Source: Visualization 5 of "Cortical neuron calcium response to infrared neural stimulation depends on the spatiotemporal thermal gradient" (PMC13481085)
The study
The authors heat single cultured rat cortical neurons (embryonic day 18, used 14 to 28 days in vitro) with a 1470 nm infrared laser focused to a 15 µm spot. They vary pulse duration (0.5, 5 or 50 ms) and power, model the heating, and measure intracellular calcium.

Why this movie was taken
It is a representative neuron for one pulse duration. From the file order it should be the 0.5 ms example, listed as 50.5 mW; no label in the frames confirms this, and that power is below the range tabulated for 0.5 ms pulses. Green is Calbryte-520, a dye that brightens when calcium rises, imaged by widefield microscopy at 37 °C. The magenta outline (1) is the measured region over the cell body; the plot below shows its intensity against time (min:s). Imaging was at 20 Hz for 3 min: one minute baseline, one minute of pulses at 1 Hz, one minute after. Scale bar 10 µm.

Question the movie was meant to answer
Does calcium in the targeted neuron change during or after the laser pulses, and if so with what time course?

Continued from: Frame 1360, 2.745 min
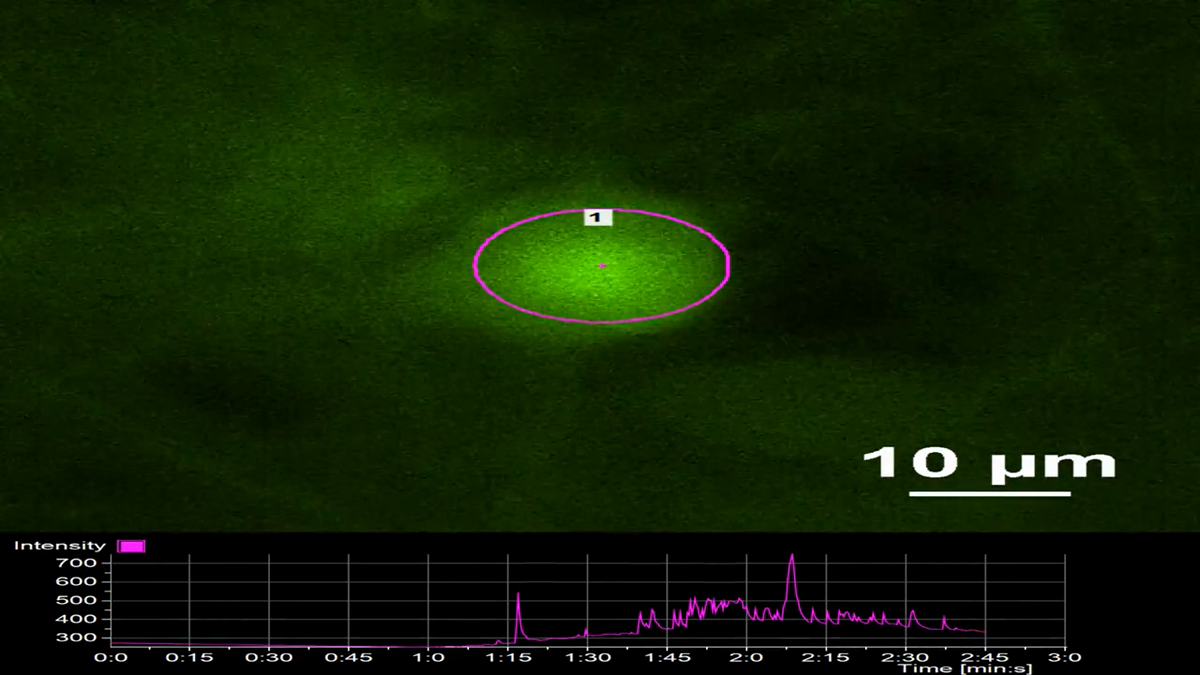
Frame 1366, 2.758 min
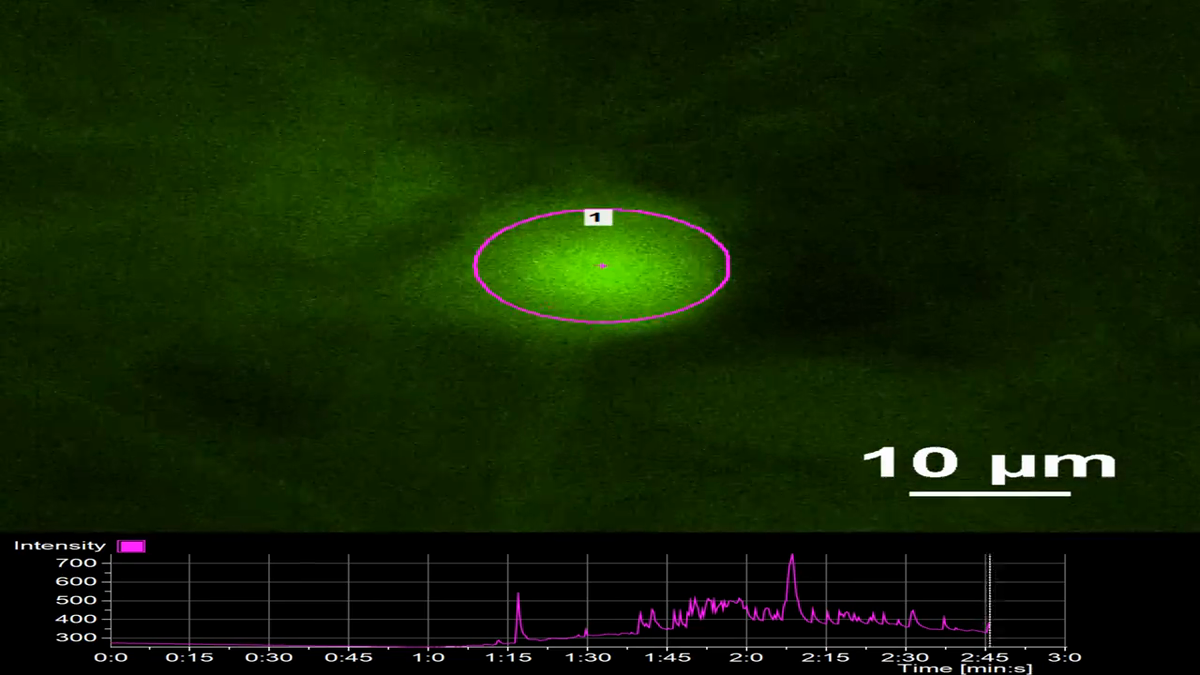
The targeted neuron fires again about 46 s after the last scheduled pulse, ending roughly 9 s of quiet. Calbryte-520 in its soma jumps from about 330 to about 375. Within about a third of a second the whole soma brightens to its rim and the thick process lights up with it, along with an extension on another side. Entry into several compartments at once, well beyond the heated spot, again fits one or a few spikes opening voltage-gated channels better than store release confined to the soma.

The process and soma edge fade within about half a second while the core stays bright, so clearance from thin compartments is still fast. The neuron has therefore kept its excitability even as its calcium floor sinks, and the recent quiet was a longer gap, not an end to firing. The neighbour does not brighten and no processes of other neurons flash with it, so a shared burst is unlikely; spontaneous spiking or an unseen synaptic input could each have triggered this.

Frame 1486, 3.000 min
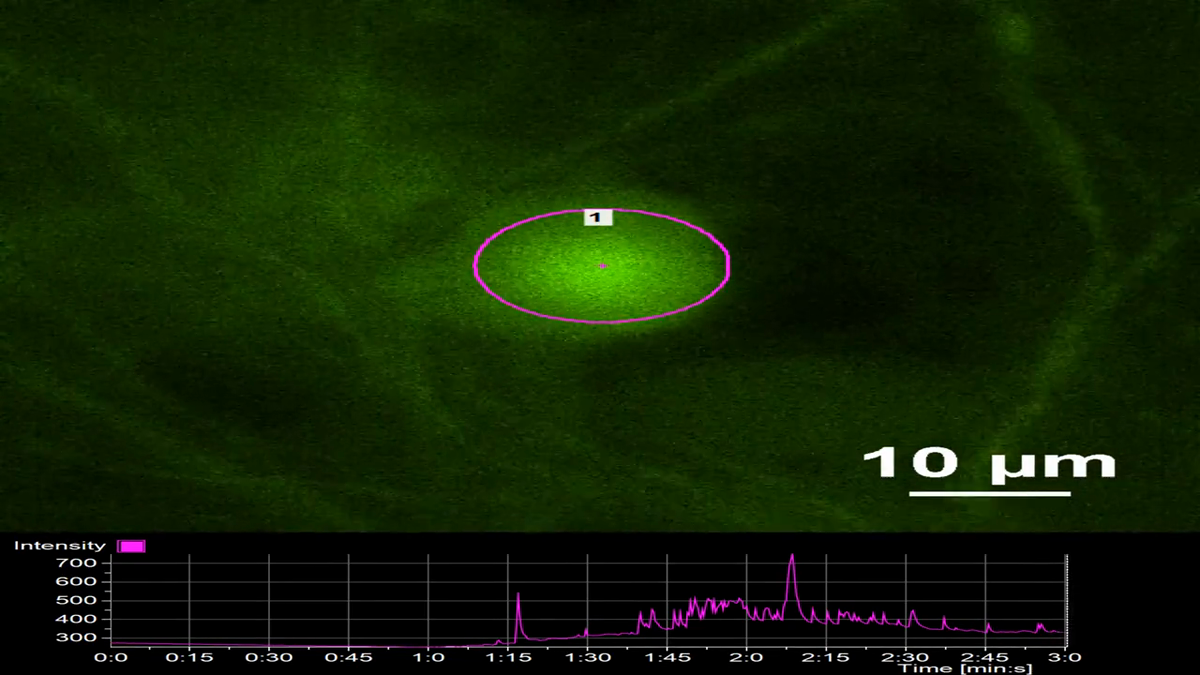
The targeted neuron ends the recording still weakly active, with calcium held above its starting level. Calbryte-520 in the soma falls from the 2:46 transient to about 335, gives a double peak to roughly 375 near 2:55 with little or no lighting of its process, then returns to about 330 by 3:00. The floor has barely moved since 2:45, so the earlier view that recovery had not stalled now looks too optimistic. Bleaching would lower the signal, so the level floor suggests a small continuing entry or slow mitochondrial release is balancing clearance. Other neurons' processes still flash, as they did from the start.

Over the whole movie, this neuron was silent for a minute, began a slow rise within a couple of seconds of 1:00, fired from about 16 s into the pulses, accumulated calcium as firing became crowded, and recovered only partly in the minute after. That time course fits gradually raised excitability better than a response to each pulse. In spinal cord slices, repeated infrared trains give a similar progressive rise in neurons, abolished by blocking sodium channels (PMC11437012). Without blockers or an unheated control here, spontaneous or synaptic firing, channel entry and store release cannot be separated, and one minute cannot show whether the elevation is reversible or early damage.

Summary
A cortical neuron keeps cytosolic calcium low by balancing entry through membrane channels and release from stores against pumps, exchangers and buffers. For the first minute the target is silent: Calbryte-520 only drifts from about 270 to 250, probably from bleaching, although other neurons' processes flash every few seconds. From about 1:00, when pulses are due, calcium creeps up, mostly in the middle of the soma. A small transient near 1:13 stays there; a burst to about 540 near 1:17 reaches the thick process and thinner neurites, then mostly clears within seconds. Such firing resumes near 1:40, and from about 1:50 crowded transients keep calcium between roughly 400 and 510, suggesting entry outpaces clearance.

After the scheduled end at 2:00, calcium dips to about 400, then peaks near 750 at 2:08. It falls back to 380–400 while the neuron fires every one to three seconds, and sinks to about 330 by 3:00 as transients thin out. The fast rises through the cell's own branches suggest spikes opening voltage-gated channels; the slow, centre-weighted rise may have another source, and what keeps the floor raised remains unknown.

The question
Partly answered. Calcium does change, both during and after the scheduled pulses: a sloping but silent baseline to 1:00, a gradual rise starting within a couple of seconds of it (1.085 min), a first clear transient about 13 s in (1.242 min), a whole-cell burst (1.248 min), accumulation with repeated transients (1.636 min onward), a largest peak about 8 s after the pulses (2.145 min), a raised floor (2.406 min) and incomplete recovery (3.000 min). The trace shows no consistent one-to-one response to pulses.

The timing of the slow rise, and the fact that other neurons in view flash before, during and after the pulses without such a rise, point to a local effect on the target. The movie still does not prove that heating was the cause or identify the calcium source. Pulses are not marked, there is no unheated control or blocker, and this is one neuron whose pulse settings are unconfirmed.

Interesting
1. The largest transient follows the last scheduled pulse by about 8 s, so excitability may outlast heating. The timing is fairly certain; the cause is not, since spontaneous bursting is possible and other neurons' processes flash around the same time. Patch recording with synaptic blockers or tetrodotoxin, against sham pulses, would test this.

2. The neighbouring cell begins to brighten near 1:06, before the target's first transient, in a strip lying against the target that spreads to its body. A second, larger rise follows the burst, saturates the display, then fades. This could be an astrocyte responding to heat, or to glutamate for the second rise; infrared pulses do trigger TRPV4-dependent astrocyte signals in spinal cord slices (PMC11437012). The order is clear, but the cell's identity is a guess. Cell markers, TRPV4 and glutamate-receptor blockers and moving the laser spot would help.

3. The target has two kinds of calcium rise: a slow one and small transients concentrated in the middle of the soma, and fast ones that fill rim and branches. The first may be store release or nuclear calcium, the second spikes. The distinction is fairly clear, but cell thickness also favours the centre, and I am only moderately confident of the sources. In hippocampal neurons calcium crosses freely into the nucleus (PMC1950097), so gene expression could be affected. Store-depleting drugs, tetrodotoxin and confocal imaging with a nuclear calcium sensor would separate these.

